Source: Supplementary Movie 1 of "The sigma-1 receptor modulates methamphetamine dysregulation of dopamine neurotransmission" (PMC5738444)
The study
The authors use cultured cells, neurons, brain slices and rodents to ask whether the sigma-1 receptor (σ1R), a chaperone protein of the endoplasmic reticulum (ER), affects the dopamine transporter (DAT) and responses to methamphetamine.

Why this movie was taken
It belongs to the part on where σ1R and DAT are located in the cell. It is time-lapse confocal imaging of living cultured cells that express YFP-DAT (yellow, used to mark the plasma membrane) and σ1R-CFP (cyan, used to mark the ER). The line is not named for this movie; the paper uses YFP-DAT versions of both CHO and HEK cells. No drug treatment is stated. Single merged two-colour view, 14 frames; one cell fills most of the field, with parts of neighbours at the edges. White arrows were added by the authors and are at the same positions in the first and last frames. No clock or scale bar is seen in those frames, and the frame interval is not given.

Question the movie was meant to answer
How is the σ1R-CFP signal arranged relative to the YFP-DAT signal, and does this arrangement change or stay the same over time?

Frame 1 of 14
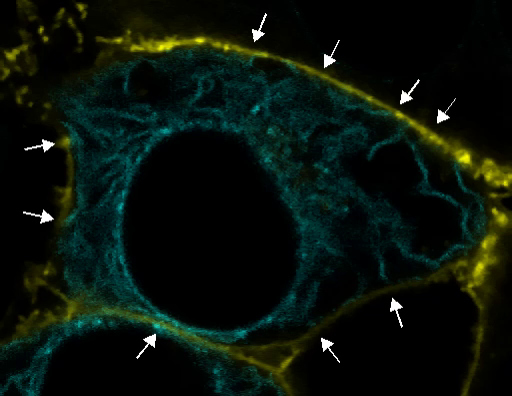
The cell has two membrane systems that meet at its edge. YFP-DAT, a transporter that takes dopamine back up across the plasma membrane, outlines the cell and is brightest in the thicker, irregular membrane at its corners. A few faint DAT spots beside the nucleus are probably transporter in the Golgi or endosomes. σ1R-CFP, an ER chaperone, fills the ER: it rings the unlabelled nucleus at the nuclear envelope, forms a dense perinuclear network, and thins into single tubules in the tapered end, where they skirt dark, ER-free spaces that may be vacuoles. The neighbour at lower right has DAT at its border but no visible σ1R-CFP, so σ1R expression varies between cells.

In other cells, ER–plasma membrane contacts hold the two membranes roughly 20 nm apart (PMC7387695), and σ1R is enriched at such junctions (PMC8112866). The movie asks whether σ1R-bearing ER holds such positions beside DAT. Already, σ1R is largely separate from DAT but comes close at restricted places. The best candidates for cortical ER are a thin strip running flush with the lower membrane, between the two lower-right arrows, and a small wedge against the upper membrane beside an ER-poor pocket. Tubules also end near both edges. Below the nucleus, two cells abut, so σ1R there could belong to either. Confocal resolution, about 200 nm, can show proximity but not binding, and one frame cannot distinguish lasting contacts from passing ones.

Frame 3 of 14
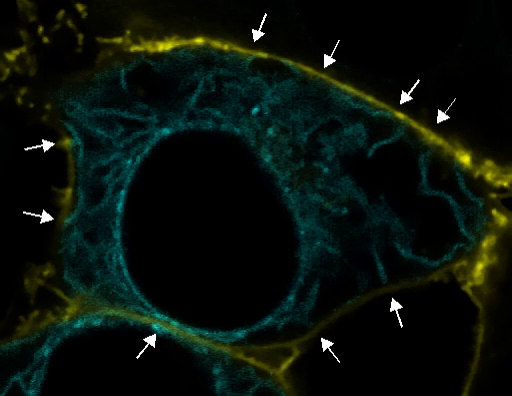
The σ1R-bearing ER is remodelling while the DAT-marked cell edge holds still. In the tapered end, two tubules met in an arch just beneath the upper membrane. The one nearer the tip has now swung toward it, and its upper end appears separated from the other. The tubule may have slid along a microtubule or lost its junction, but a link just outside the optical section would look the same. Closer to the tip, a bowed stretch of tubule has straightened, and above the nucleus a small loop has opened into a straighter strand. Straightening suggests membrane tension shortening the tubules between their attachments.

Several near-membrane positions outlast this movement. The arch's other tubule still ends under the upper edge, the lone tubule below still points at the lower membrane, and ER still lies against DAT at both left-edge arrows. This favours local anchoring, probably by ER–plasma membrane tethers, over chance approach, although three frames cannot establish lasting contact.

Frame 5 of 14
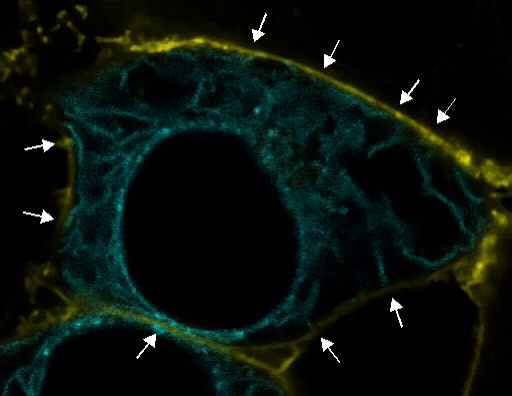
The ER keeps reshaping between positions that barely move. The long σ1R-bearing tubule in the tapered end had a sharp step in its middle, which relaxes over two frames into a smoother slant, while its far end stays joined to the ER at the tip. This fits membrane tension shortening a kinked tubule, or a pull at the kink being released. Its upper end drifts back toward the arch's other tubule, with only faint σ1R signal between them. The earlier swing was therefore at least partly reversible, which makes a lasting loss of the junction less certain. Above the nucleus, the strand that had straightened is hooked again, so tension alone does not explain its shape; motor pulling or thermal bending probably contributes.

The lone tubule still ends just short of the lower membrane, and σ1R-bearing ER still lies beside DAT at both left-edge arrows, although the ER beside the lower one has changed shape. Persistent proximity with moving tubules between supports local anchoring, but the tethers themselves are not visible.

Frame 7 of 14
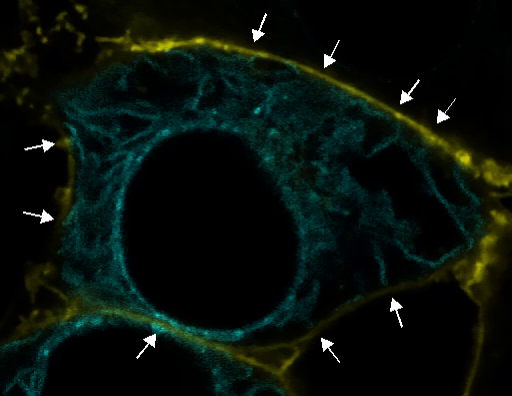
The σ1R-bearing ER in the tapered end is tightening into straighter lines between junctions that hold. The long tubule still had a bend in its middle; most of that bend is gone within one frame, and by the next the tubule runs almost straight to its sharp junction with the ER near the tip. This strengthens the case for membrane tension shortening a tubule held at both ends, although motor pulling could add to it. The arch's other tubule also loses its curve, and the faint strand running on from it toward DAT at the upper edge stands out as a thin line, which would fit a membrane attachment there. The gap between the arch's two arms is starting to fill with diffuse σ1R signal, so ER is probably returning to the section there rather than being lost. Meanwhile, a diffuse patch of perinuclear ER spreads a little into the ER-free space, perhaps a sheet or dense tubules entering the optical section.

The lone tubule still ends just short of the lower membrane, and ER remains beside DAT at the left-edge arrows. The ER network is therefore changing shape while its near-DAT positions largely persist, as local anchoring would predict.

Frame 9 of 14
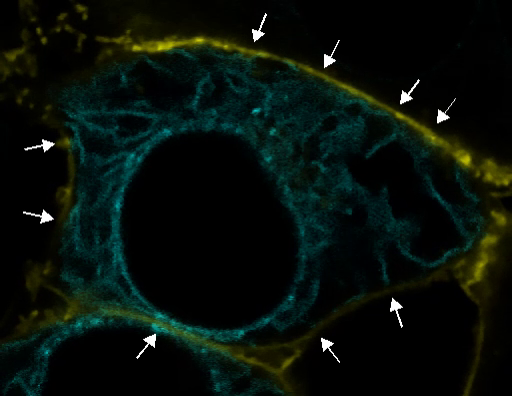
The σ1R-bearing ER fills in around the ER-free spaces of the tapered end while the long tubule stays taut through most of its length. The lower part of that tubule is still nearly straight; only its upper stretch has blurred and perhaps bowed slightly, so a general loss of tension is not needed. That blur belongs to a diffuse band of σ1R that now spans the gap between the arch's two arms, which may be a small sheet or tubules lying partly out of the optical section. Reconnection is therefore possible, but a defined tubule link is not resolved. On the nuclear side, the diffuse patch grows by about a third in area, mostly within one frame, and pushes further into the ER-free space. Such speed fits a sheet spreading or sliding into the section.

Near the tip, the corner between the long tubule and the ER beyond it blunts a little, and that ER sags into a smoother bowl without the two parting. The faint strand from the arch's other tubule toward DAT has merged with the diffuse band, so whether it marks a membrane attachment stays open. The lone tubule again ends just short of the lower membrane, and ER remains beside DAT at the left-edge arrows, so several near-DAT positions persist.

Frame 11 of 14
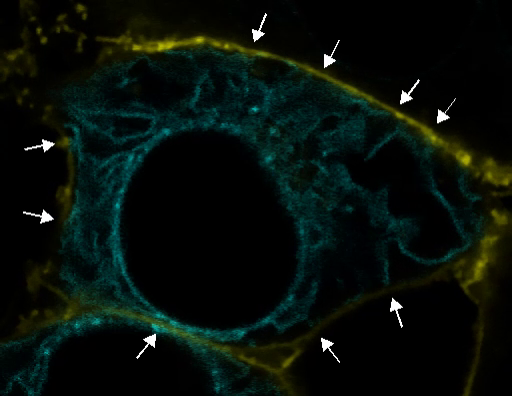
The long σ1R-bearing tubule in the tapered end changes shape unevenly: it bends, then straightens only in its lower half. Its upper half leans toward the upper membrane instead, so the tubule turns at its middle. Uniform membrane tension would straighten the whole span, so local forces, such as motor pulling or a shifting attachment, probably act on top of it. The bowl-shaped tubule it joins stays curved and becomes smoother. Diffuse σ1R signal still bridges the arch, without a resolved tubule. Nearer the tip, a short tubule beside DAT goes from a slant to a hook, perhaps because one end is held while the other moves.

The lone tubule swings more at its base than at its end: its upper part moves toward the tip and the tubule straightens, while its lower end shifts only slightly and stays just short of the lower membrane. A free end would be expected to wander, so the end is probably held. The gap to the DAT peak is still a little wider than the tubule itself appears, however, so a hold on a microtubule or the cortex fits this plane at least as well as a short ER–plasma membrane tether. The thin strip of ER farther along the lower membrane lies closer and keeps its course. ER also remains beside DAT at the left-edge arrows, so the separate but adjacent arrangement persists.

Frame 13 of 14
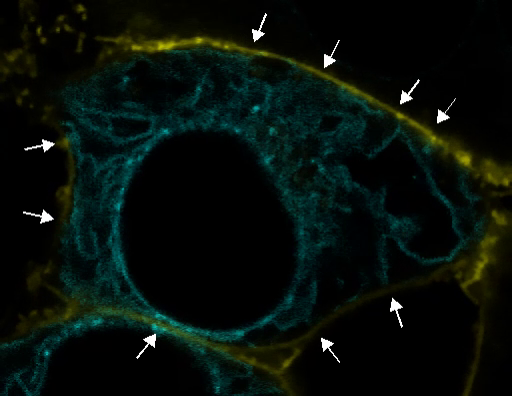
The σ1R-bearing ER has resolved its arch beneath the upper membrane again, close to where it stood at the start. One frame ago only a diffuse band of signal joined the two arms; now the long tubule's upper stretch is a defined line that swings back to meet the other tubule close beneath DAT, near an arrow. The tubules may have fused, as atlastin does at ER junctions in other cells (PMC5021524), or an intact link may have moved back into focus; either way, the earlier separation was not lasting. Return to the same near-DAT site suggests a local attachment, but does not show one.

Lower down, the long tubule bends inward and its corner with the bowl opens, so the ER-free space narrows at the tip side. A shifting junction or motor pull could do this. Near the left edge, a U-shaped tubule has become distinct, and the main ER strand at the lower arrow now stands farther from DAT than before, although fainter ER is still nearby. At the upper left arrow ER stays close to DAT, and so do the strip along the lower membrane and, just short of it, the lone tubule's end. The two proteins therefore keep largely separate membranes, with some close approaches that persist and others that loosen; binding remains untested here.

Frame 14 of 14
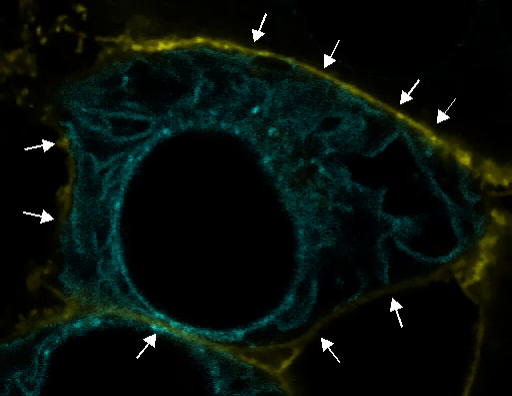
The σ1R-bearing ER ends the movie still reshaping inside a DAT-marked edge that has barely moved. Left of the nucleus, strands beside the nuclear envelope resolve into a clearer fork, while the closed lower end of a U-shaped tubule near the left edge fades. Tubules probably slid or lost a junction there, though a slight shift through the optical section could do the same. In the tapered end, the long tubule and the bowl now run together in a rounded curve, so their corner has relaxed further without the two parting. The arch's two arms still meet beneath the upper membrane, with their link no weaker than one frame ago. Two frames of a defined link make a junction more likely, but cannot tell new fusion from an old link back in focus.

The strip along the lower membrane, the wedge under the upper membrane and the ER at the upper left arrow still lie beside DAT, and the lone tubule still ends just short of it. At the lower left arrow the main ER strand has drawn back by roughly one tubule width since the start. Across the movie, σ1R stays mainly in the ER and DAT at the cell edge; several close approaches outlast the remodelling between them, but not all. Local ER–plasma membrane tethering would explain the lasting ones, but neither tethers nor σ1R–DAT binding is shown, and the unknown frame interval leaves contact lifetimes unmeasured.

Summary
This cell keeps its two labelled proteins mainly in separate membranes: DAT in the plasma membrane, and the chaperone σ1R in the nuclear envelope and ER. The ER is dense around the nucleus and thins to single tubules in the tapered end. The frame interval is unknown, so times are frame numbers.

The DAT-marked edge barely moves while the ER reshapes throughout. DAT signal dims steadily, by about a third overall, in this cell and its neighbours alike, which is probably photobleaching rather than DAT leaving the membrane. In the tapered end, an arch of two tubules beneath the upper membrane separates by frame 2 and is most open at 3. Diffuse σ1R signal fills the gap by about frames 8–9 and resolves into a defined tubule link at 13 that holds at 14. The long tubule loses its kink and is nearly straight by frames 6–7; after that only parts of it bend, and its corner with the bowl-shaped tubule opens from 11 into a rounded curve at 14. Membrane tension, motor pulling and shifting junctions probably all contribute. Meanwhile, a lone tubule's end stays just short of the lower membrane, and thin ER lies along parts of the plasma membrane. Local ER–plasma membrane tethers or cytoskeletal holds would explain this, but neither is visible.

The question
The movie answers this partly. σ1R lies mainly inside the DAT outline and approaches it at restricted sites, and this overall arrangement is stable from frame 1 to 14. The details vary by site. The steadiest close approaches are a thin strip of ER flush with the lower membrane, between the two lower-right arrows, and a small wedge against the upper membrane; these look most like cortical ER. In other cells σ1R is enriched at ER–plasma membrane junctions (PMC8112866) and hardly reaches the plasma membrane itself (PMC8561001). ER also stays close at the upper left arrow, but at the lower left arrow its main strand draws back by frames 13–14. The arch loses and regains its link near DAT. Not every stretch near the arrows has close ER: an ER-poor pocket beside the uppermost arrow persists throughout, with the wedge at its far end, and σ1R where two cells abut could belong to either. Confocal resolution cannot show binding or gaps of tens of nanometres, and contact lifetimes remain unmeasured.

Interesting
First, the lone tubule's upper part swings by frame 11 while its lower end shifts much less. This suggests a held tip; I am fairly sure of the behaviour, but not the cause, because the gap to DAT stays a little wider than the tubule appears. Imaging it with a contact-site marker and labelled microtubules, then depolymerising the microtubules, would separate tethering from a cytoskeletal hold.

Second, the long tubule straightens early, then bends in one part while another stays straight, and the bowl it joins behaves differently. This could reflect local motor forces on top of membrane tension; uneven tension at ER junctions has been inferred in other cells (PMC8355327). I am moderately sure, because focal drift could mimic some changes. Fast volume imaging with kinesin or dynein inhibition would test it.

Third, ER-free spaces persist in the tapered end, and a diffuse patch of σ1R-bearing ER, faint at the start, expands into one mainly between frames 7 and 8 and remains at 14. The spaces could be vacuoles or organelle-rich cytoplasm, and the patch an ER sheet. The patch is clear, but its identity is uncertain. Endosome and lysosome dyes, correlative electron microscopy and cells with lower σ1R expression would help, since overexpression may itself alter the ER.

